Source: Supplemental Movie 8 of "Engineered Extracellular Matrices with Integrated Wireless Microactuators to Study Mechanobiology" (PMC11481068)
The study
The authors build suspended networks of synthetic dextran (DexMA) fibres carrying the cell-adhesive peptide RGD, glue a small nickel magnetic actuator into each network, and rotate it with an external magnetic field. This deforms the fibres, and so loads the cells attached to them, while the cells are filmed.

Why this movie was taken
It is part of the test of calcium signalling under mechanical loading. An epithelial cell (MDCK, the epithelial line listed in the methods) is filmed during actuation; in these experiments the field is rotated by 90° from the resting position. Cells were seeded sparsely so that force reaches them through fibres rather than cell-cell junctions. They were loaded with the calcium indicator Calbryte 520 AM (brighter when calcium rises), shown in false colour; no colour key is given. Single panel, 10× objective. The printed clock runs from 0.0 to 29.6 s over 297 frames, about 0.1 s apart (the methods state recording at 100 Hz). Scale bar 10 µm. The moment actuation begins is not marked.

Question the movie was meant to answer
Does the calcium signal in the cell change during actuation, and if so, where and when?

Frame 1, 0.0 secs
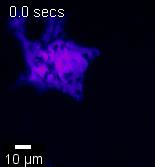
A single MDCK cell hangs in the dextran fibre network, probably gripping RGD through integrins and pulling on the fibres with its actomyosin cortex. Its shape fits that: the edges curve inward between pointed corners, and two arms reach away from one side of a body roughly 40 µm across, as expected for a cell held under tension at a few attachments. The fibres themselves are not visible, so those anchor points are inferred.

At rest, epithelial cells hold cytosolic calcium near 100 nM by pumping it out of the cell and into the ER, against a roughly ten-thousand-fold gradient across the plasma membrane. That gradient lets a brief channel opening act as a signal. Rotating the magnet should pull on the adhesions; stretch-activated channels such as Piezo1 could then admit calcium, and IP3 receptors could amplify it from the ER.

For now Calbryte is dim throughout, consistent with resting calcium. It is somewhat stronger in a broad central region, probably the nucleus and the thick cytoplasm around it, and in a small patch to one side; the arms and corners are weakest. Because this single-wavelength dye also reports cell thickness and dye loading, these differences need not be calcium gradients. Small dark spots are probably vesicles or vacuoles that exclude dye.

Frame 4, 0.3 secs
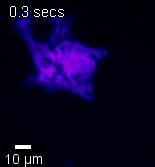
The cell is being carried by its fibres, not crawling. In 0.3 s the whole body and both arms shift steadily about 4–6 µm to the same side. That is roughly 15 µm/s, whereas epithelial cells crawl at around a micrometre per minute or less. The magnet has probably begun to deform the network. The lower corner appears to travel slightly farther than the arms, which hints at slight rotation or shear and argues against a pure stage shift, though the difference is small.

All the corners hold their arrangement, so the cell seems to keep its grip and mostly rides along with little visible stretch. Movement alone need not open channels; membrane or cortical tension has to rise.

Calbryte travels with the cell in the same pattern and shows no sustained rise, so there is no detectable calcium response yet. Because motion is under way from the outset, the first frame may not be a fully unloaded baseline, as my earlier note implied.

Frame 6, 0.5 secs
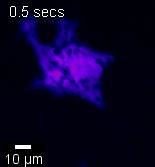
The network is now straining the cell as well as carrying it. The arm on one side advances about 3 µm in 0.2 s, the body about 5 µm and the opposite lower corner roughly 8 µm. The distance from that arm to the corner therefore grows by perhaps 5–10%, while the width across the body holds or shrinks slightly. This revises my "little visible stretch". A faint object below the cell, probably also riding on the network, moves farther still, so the fibres are deforming unevenly and a stage shift is unlikely.

All the attachments hold, so tension is probably rising in the cortex along this axis, the condition that could open stretch-activated channels.

Calbryte shows no cell-wide or spreading rise. The small side patch stays strong while neighbouring spots fade, and several dark vesicles look sharper, so a slight tilt or focus change could explain these differences. Channels such as Piezo1 can open within milliseconds, but any entry so far is too small or local to detect.

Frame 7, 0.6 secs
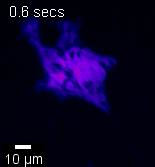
The network keeps stretching the cell along the axis from the far arm to the lower corner while carrying it the same way. In 0.1 s the arm moves about 2 µm, the body a little under 3 µm and the corner a little over 4 µm, so that axis gains roughly another 3%. That is near measurement error for one step, but it continues the earlier trend, and the arm still lags the body as before. Every corner is still held, so the integrin–RGD grips are probably intact and still passing load into the cortex.

Calbryte again moves with the cell without a net rise. The side patch and the strip beside the probable nucleus stay strongest, with no spread into the arms or the loaded corner, where entry through stretched membrane might first appear. Two dark vesicles near the upper edge look narrower, but at this speed a small tilt or focus change could explain that. The load has therefore not yet produced a detectable calcium response.

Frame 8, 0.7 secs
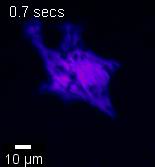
The network goes on stretching the cell along the axis from the far arm to the lower corner. In 0.1 s the arm tip moves about 2 µm, the body about 3 µm and the corner nearly 5 µm, so that axis lengthens by roughly 3–4% while the width across the body stays about the same. Displacement grades along the cell, as expected if the fibres holding the corner travel farther than those holding the arm. A fine line from beside the probable nucleus toward that corner is clearer. It could be a taut cortical ridge or an adherent fibre, though better focus would also sharpen it.

The two vesicles near the upper edge look rounder again, so their narrowing in my last note was probably blur or tilt.

Calbryte is marginally stronger over the central region, but the stretched corner and arms stay dim and nothing spreads. That is within the focus-related variation so far, so a calcium response remains undetected.

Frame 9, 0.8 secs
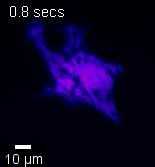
The network keeps stretching the cell along the axis from the far arm to the lower corner. In 0.1 s the arm tip moves about 2 µm, the mid-body about 3.3 µm, a vesicle nearer the corner about 4 µm and the corner nearly 5 µm, so the axis gains another 3–4% while width holds. The graded displacement suggests that strain spreads through the cell body. At this rate actomyosin has little time to remodel, so the cytoskeleton probably deforms mostly elastically. One correction: the corner's greater travel means fibres there move farther, not that they pull harder, since tension should roughly balance across the cell.

Calbryte shows no net rise. The side patch persists, small peaks beside the probable nucleus shift within earlier flicker, and the corner stays dim. Membrane folds and caveolae, known to buffer tension in other cells, may delay channel opening, or any entry may still be undetectably small.

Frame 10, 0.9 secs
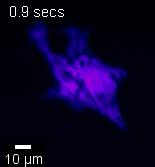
The network pulls the cell longer still, at about the same pace as in the last step. In 0.1 s the far arm tip moves roughly 2 µm, the side patch about 3.5 µm and the lower corner nearly 5 µm, so the arm-to-corner axis gains perhaps 3–4%. Since the first frame that axis has lengthened from about 61 to 79 µm, nearly 30%, while the distance from the side patch to the opposite small corner has narrowed by about 7%. A cell tilting into the focal plane would look longer but should not narrow this way, so much of the change is probably real stretch. The vesicle beside the side patch now looks drawn out along the same axis, which suggests that strain reaches the cell interior; the rounder vesicle at the upper edge does not clearly follow.

Calbryte looks slightly stronger over part of the central region, but the side patch is no stronger and a smaller patch nearby fades. The stretched corner and arms stay dim, so a calcium response remains undetected, even though stretch of this size can raise calcium in other epithelia.

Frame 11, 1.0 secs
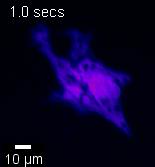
The network is still stretching the cell, a little more slowly than in the last step. In 0.1 s the far arm tip moves about 2.3 µm, the body about 3.5 µm and the lower corner nearly 5 µm, so that axis gains roughly another 3% while the width across the body holds. Every corner keeps its place in the outline, so the adhesions are probably still carrying the load.

The vesicle beside the side patch is no longer than before despite this extra strain, which weakens my suggestion that its drawn-out shape showed strain reaching the interior.

Calbryte looks fuller and more even over the probable nucleus, but the dark gap beside it deepens, fine lines toward the corner sharpen and more small dark vesicles appear. That points to the cell moving into better focus, because a cytosolic calcium rise alone should not darken the gaps. The side patch is not clearly stronger, and the arms and corner stay dim, so a calcium response remains undetected.

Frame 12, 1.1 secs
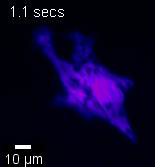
The network keeps lengthening the cell at about the same rate. In 0.1 s the far arm tip moves roughly 2 µm, the body about 3.5 µm and the lower corner nearly 5 µm, adding about 3% along that axis. Every corner is still held, so the adhesions are probably resisting the load without slipping.

Calbryte is now stronger over a larger part of the probable nucleus, extending the slight gain seen there since 0.7 s, and the side patch has a sharper peak. Better focus explains this less easily than in my last note, because the upper-edge vesicles look softer and the dark gap beside the nucleus shallower. A small calcium rise is therefore possible, since calcium can pass from cytosol to nucleus through nuclear pores. However, a spot near the elongated vesicle fades, the arms barely change, and tilt or altered thickness along the light path could also strengthen the centre. I would call this a candidate rise that needs to persist, with no sign of a wave from the stretched corner.

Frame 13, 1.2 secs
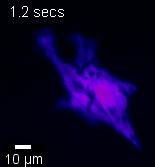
The network keeps lengthening the cell at a similar rate. In 0.1 s the far arm tip moves about 1.6 µm, the side patch nearly 3 µm, a vesicle below the probable nucleus about 4 µm and the lower corner nearly 5 µm, so that axis gains another 3–4% while the width across the body holds. The cell keeps every corner, so its integrin–RGD grips are probably still bearing the load.

The candidate Calbryte rise over the probable nucleus persists, and is perhaps slightly stronger, but the evidence for calcium is no better. The upper-edge vesicles and the dark gap beside the nucleus have sharpened again, so the cell's return toward focus could account for the gain. The side patch has not clearly strengthened, and the arms stay dim. The cytoplasm near the stretched corner looks marginally stronger, too little to separate from focus. If stretch-activated channels have opened, the calcium they admit has not yet produced a spreading or cell-wide response.

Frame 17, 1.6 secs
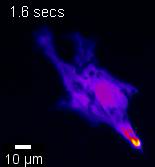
The cell now answers the stretch with a local calcium rise at its loaded lower corner. That corner was dim at 1.2 s; Calbryte appears near its tip by 1.3 s, climbs steeply by 1.4 s, and then spreads toward the body, reaching roughly 14–16 µm back by 1.6 s. Focus cannot explain this, because the corner rises severalfold while the rest of the cell barely changes.

The network stops abruptly rather than easing to rest: the body was moving over 3 µm per 0.1 s up to 1.2 s and is almost still from 1.3 s, probably because the actuator has reached the end of its turn. Calcium therefore becomes visible within about 0.1 s of peak stretch. It probably enters near the tip, through stretch-activated channels such as Piezo1 or a small membrane tear where a fibre pulls. A dim taper continues a few µm beyond the strongest spot, so the corner seems to stay attached, but that excludes neither. The inward spread, tens of µm/s, could be diffusion of calcium and calcium-bound dye, perhaps aided by ER release.

The probable nucleus creeps up by about 10% and the side patch does not follow, so my earlier candidate rise there may be focus or thickness; a small real component cannot be excluded.

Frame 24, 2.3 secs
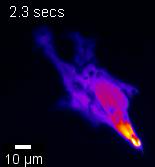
The cell's calcium rise is now moving out of the loaded corner into the body while its source stays on. The cell barely moves over these 0.7 s, so neither transport nor focus explains the change. Calbryte strengthens throughout the corner by 2.0 s. The strongest zone ends where the corner widens, about 16 µm from the tip, but the leading edge of a weaker rise keeps going at roughly 25 µm/s, with no clear slowing, and reaches the probable nucleus at about 2.0–2.3 s.

The rise weakens steadily with distance: by 2.3 s Calbryte is more than fivefold its resting level about 10 µm from the tip, but only about 1.5-fold at 30 µm. That loss of strength fits calcium and calcium-bound dye diffusing into a larger volume and being buffered and pumped away; a self-renewing ER wave would be expected to hold its strength. The steady speed fits simple diffusion less well, because a diffusing edge should slow, so some IP3-receptor release may help it along. The nuclear rise probably includes calcium passing through nuclear pores, plus signal from cytoplasm above or below.

The tip stays near its maximum, so entry probably continues. Piezo1 often inactivates within tens of milliseconds, but it can inactivate slowly in some cells (PMC6128688), so slowly inactivating channels or a small membrane tear are worth considering. The arms and side patch remain essentially unchanged.

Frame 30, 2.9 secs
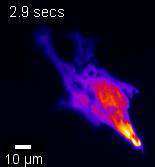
The cell's calcium rise now reaches deep into the body while the loaded corner keeps supplying it. The cell hardly moves, yet Calbryte climbs steadily over the probable nucleus, the half nearer the corner leading slightly. From about 2.6 s the cytoplasm beside the nucleus and the side patch, unchanged in my last note, strengthen modestly too. The arms stay dim.

The corner's strongest zone holds its position and intensifies, so calcium still appears to enter or be released there faster than it is cleared. This sustained source fits slowly inactivating channels or an unsealed membrane tear.

The nucleus outshines the strip between it and the corner, but it was already strongest at rest, so thickness or dye behaviour may explain that without nuclear release. Its centre lies roughly 35 µm from the tip, far for buffered calcium to diffuse in about 1.5 s. My diffusion-only reading is therefore weaker: ER release, or entry along more of the corner, probably helps, although no regenerative front is visible.

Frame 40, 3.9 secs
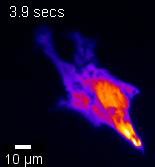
The cell's calcium rise is now filling the body while the loaded corner holds a plateau. With the cell still stationary, Calbryte climbs gradually over the probable nucleus, and the earlier lead of the half nearer the corner narrows, leaving a fairly uniform oval with a clear border. That border strengthens its identification as the nucleus. Nucleoplasm has no ER pumps inside it, so calcium entering through the pores probably equilibrates there and clears slowly; the dye also often reads brighter in nuclei, so its contrast with the cytoplasm need not mean higher calcium.

The side patch, the cytoplasm around the nucleus and the small corner on the nuclear side strengthen more modestly, and the shorter arm begins to gain too, by about a fifth; the far arm barely changes. Relative to rest the rise still falls away with distance, from about fivefold or more in the corner to just over twofold in the nucleus and about 1.6-fold in the side patch. This graded filling looks more like diffusion, perhaps with some ER release, than a regenerative wave.

The corner neither fades nor clearly gains. Entry or release there probably now roughly balances clearance and outflow, though dye or display saturation could hide a further rise.

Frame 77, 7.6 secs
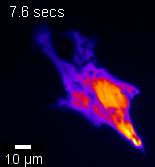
The cell is settling into a near-steady calcium gradient, with the loaded corner as its source. With the stretch still held, Calbryte over the probable nucleus rises a little further until about 5–6 s and then levels off, while the strongest zone behind the corner tip weakens slightly. The tip itself keeps a strong spot.

That opposite drift fits calcium spreading inward while entry or release at the corner eases slightly, through channel inactivation, partial resealing of a tear or stronger pumping. Bleaching alone would not favour the nucleus. The dip also means that the zone behind the tip was not hidden by complete saturation, as I had allowed.

The corner was dim at rest, so its excess over the body, lasting seconds after motion stopped, probably needs continuing supply; otherwise diffusion and pumps (PMCA, SERCA) should have flattened it. The side patch and surrounding cytoplasm reach a modest plateau by about 5 s and hold it. The shorter arm keeps gaining over the same seconds, to some 40% above its level before the rise, and then stays there, so calcium has probably reached that far end of the cell late. No wave or oscillation appears.

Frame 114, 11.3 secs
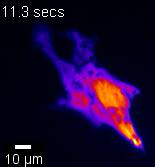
The cell is now slowly losing calcium signal, with clearance probably edging ahead of supply while the network still holds it stretched. Apart from a slight outward creep of the far arm, the cell does not move over 3.7 s. Calbryte drifts down most clearly in the strong zone behind the loaded corner's tip, by about a tenth. The probable nucleus, side patch and surrounding cytoplasm fade by rather less, and the tip keeps a small, intense spot.

The shrinking of the strong zone toward the tip fits a weakening source there, through channel inactivation or partial resealing of a tear, while PMCA and SERCA pumps remove calcium along the corner. The nucleus, without pumps inside it, should follow the cytoplasm with a delay. Bleaching or general dye loss explains little of this, because both arms keep their signal, including the shorter arm's late gain.

The gradient nevertheless persists about 10 s after the rise began, so some local supply probably continues.

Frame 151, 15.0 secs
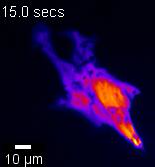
The cell continues its slow decline in calcium signal, with no new release or entry event and almost no movement, so the network is probably still holding it stretched. Calbryte fades mainly in the strong zone behind the loaded corner's tip, which dims and narrows gradually. The probable nucleus loses only a little, the side patch and arms hardly change, and the tip keeps its small, intense spot.

This extends the pattern in my last note: supply at the corner is probably weakening while pumps clear what remains. Loss without a sudden drop fits channels inactivating gradually or a small tear slowly resealing; in other cells, resealing commonly takes 10–60 s (PMC7029045), and needle-wounded MDCK cells take around 30 s (PMC5769656). A tear could also let dye escape near the corner, so part of the dimming there may be lost indicator rather than lower calcium. Bleaching adds little, because the side patch and arms hold almost level.

The tip spot outlasting its surroundings suggests continued entry there, although dye trapped in an organelle or damaged cytoplasm could look similar.

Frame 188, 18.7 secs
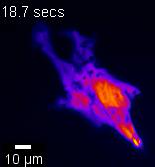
The cell keeps clearing calcium signal slowly while the network holds it still, and the loss now includes the tip of the loaded corner. Calbryte declines in the strong zone behind the tip and in the strip leading to the probable nucleus, and from about 17.5 s these two begin to fall faster. The tip spot, which I had described as holding, loses some of its peak too. The nucleus fades slightly; the side patch and arms barely change.

Supply at the corner is probably easing further while pumps remove what enters. Because the side patch and arms hold level, bleaching is an unlikely cause; dye loss through a tear could still contribute near the corner.

A darker gap separates the tip spot from the zone behind it. It has been there since calcium first filled the corner and keeps roughly the same contrast, so it probably marks a fixed structure that excludes dye, such as a vesicle, a fold or a crossing fibre, rather than a break in the calcium gradient. The spot may therefore still report calcium at the tip, although local thickness could add to its strength. No new wave or oscillation appears.

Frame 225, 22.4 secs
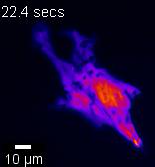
The cell's recovery now speeds up, beginning at the loaded corner and passing into the body. With no movement, Calbryte in the zone behind the tip falls nearly twice as fast as before until about 21 s, then more slowly, and the tip spot shrinks and dims with it. The probable nucleus steepens its decline about a second or two after the corner, its near half first. The side patch, level for about 6 s until 19 s, then starts to fall too. The corner zone is now weaker than the nucleus, though still above its dim resting level.

That order fits a further drop in supply at the corner, through channel closure or resealing of a tear, followed by draining of what it had been feeding. The nuclear delay is what I expected: as pumps lower cytosolic calcium, nuclear calcium probably drains out through the pores. The tip spot falling with its surroundings suggests it reports at least some calcium, rather than only a fold or trapped dye.

Relative to their earlier gains, the side patch and nucleus lose similar fractions, about a fifth, so their fall looks like one shared recovery. Bleaching should not speed up suddenly, and the arms barely dim, so real clearance is the better reading, with dye loss near the corner still possible. Because the stretch appears to be held, the cell is recovering without being unloaded.

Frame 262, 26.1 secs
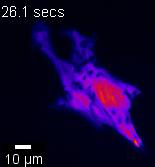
The cell goes on losing calcium signal, now at similar relative rates throughout. With almost no movement, the excess of Calbryte over its resting level shrinks by roughly 30% in both the probable nucleus and the zone behind the loaded corner's tip, and by about a third in the side patch. The nucleus loses the most in plain sight only because its signal is now the strongest. It falls steadily and fairly evenly, without a sudden drop or a front. A nucleus cleared through its pores should follow the cytoplasm in this way: PMCA and SERCA lower calcium outside, and nuclear calcium drains after it.

Such a shared decline suggests that supply from the corner no longer dominates and that pumps now set the pace across the cell. The arms dim only slightly, so bleaching is probably a small part; slow dye loss cannot be excluded.

The tip spot shrinks further but, with the zone behind it, stays above the dim resting level. A small residual supply there is possible, though trapped dye could also contribute. The cell shows no second calcium rise, and its decline still needs no visible unloading.

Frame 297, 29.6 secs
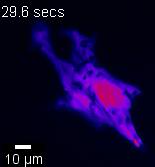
The cell is still recovering from its calcium rise, and the film ends before the recovery is complete. With almost no movement, Calbryte keeps falling smoothly and evenly across the probable nucleus, and the excess over rest drops by over a third there and in the loaded corner alike; the side patch loses about half of the little it had left. Measured against rest, the nucleus ends about 1.35-fold up and the side patch nearly back, while the zone behind the corner tip is still about 1.7-fold up. The nucleus is probably still draining through its pores as PMCA and SERCA lower cytosolic calcium. The arms dim only slightly, so bleaching alone explains these losses poorly, though dye loss through a tear could add to them.

On the movie's question, the cell's calcium signal does change: it rises at the stretched corner from about 1.3 s, as the stretching stops, spreads to the nucleus within about a second, fills the body by about 5 s, then declines over some 20 s, faster after about 18 s, without visible unloading. The timing and place support a local mechanical trigger. With one cell and no channel blocker or membrane-damage marker, the movie cannot separate stretch-activated channels from a small tear, or show how much the ER contributed.

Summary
An MDCK cell, probably held by integrin–RGD grips, was deformed by its moving fibre network. From 0 to 1.2 s the network carried it along a curved path and stretched it: the distance from far arm to lower corner grew from about 61 to 89 µm while the body narrowed by about a tenth. Narrowing argues against tilt alone, though a label near the arm makes the first lengths approximate. Motion then stopped abruptly, and Calbryte rose at the loaded corner within about 0.1 s, at 1.3 s. The rise spread inward at about 25–30 µm/s, weakening with distance, reached the probable nucleus from about 2.0 s, and filled the body, including weakly the shorter arm, by 5–6 s. The signal declined first at the corner, slowly at first and then faster from about 18 s, with the nucleus and side patch following a second or two later, and most regions remained above rest at 29.6 s. Calcium probably entered through mechanosensitive channels or a small tear, spread by diffusion with possible ER release, and was cleared by pumps. The stretch was not released; the far arm crept about 3 µm farther outward.

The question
Yes, Calbryte changes during the loading: this is clear for where and when, partial for cause. The 0.0 and 0.8 s frames show a moving, stretching cell without a detectable response. By 1.6 s the corner tip is intense and most of the body little changed; at 11.3 s the probable nucleus and surrounding cytoplasm are elevated too, and at 29.6 s the signal has partly recovered. The order supports a mechanical trigger at the corner. However, actuation onset is unmarked, no unloaded baseline is certain, and one cell without an unactuated control cannot exclude coincidence. Thickness or focus cannot readily explain so steep a local rise.

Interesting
1. The cell stretches unevenly: from 0.0 to 1.2 s, before the calcium rise, the side patch-to-corner distance grows by about half, the patch-to-arm distance by roughly 35%. Calcium starts on the more strained side, so local strain may set the site. Confidence is moderate, because tilt matters. Fast 3D imaging of membrane and fibres, with graded rotation, would test it.

2. The calcium front weakens like diffusion but keeps nearly constant speed from about 14 to 46 µm. Calcium in cytosolic extract diffuses at only about 38 µm²/s (PMC9941478), too slow alone for this spread, but mobile dye can carry it faster, and ER release could add to it. The speed is clear, the mechanism uncertain. Thapsigargin, an IP3-receptor blocker and lower dye loading would separate these.

3. Recovery has two stages while stretch is held: the corner signal lasts many seconds, longer than typical Piezo1 inactivation, then from about 18 s falls faster, with the body following. This could be a tear resealing, which takes around 30 s in needle-wounded MDCK cells (PMC5769656), or slow channels closing. The nucleus outshines the corner at the end only because it was brighter at rest; relative to rest the corner stays higher. The timing is clear in this one cell, the cause uncertain. Propidium iodide entry, calcium-free medium, GsMTx4 or Piezo1 knockout would test it.

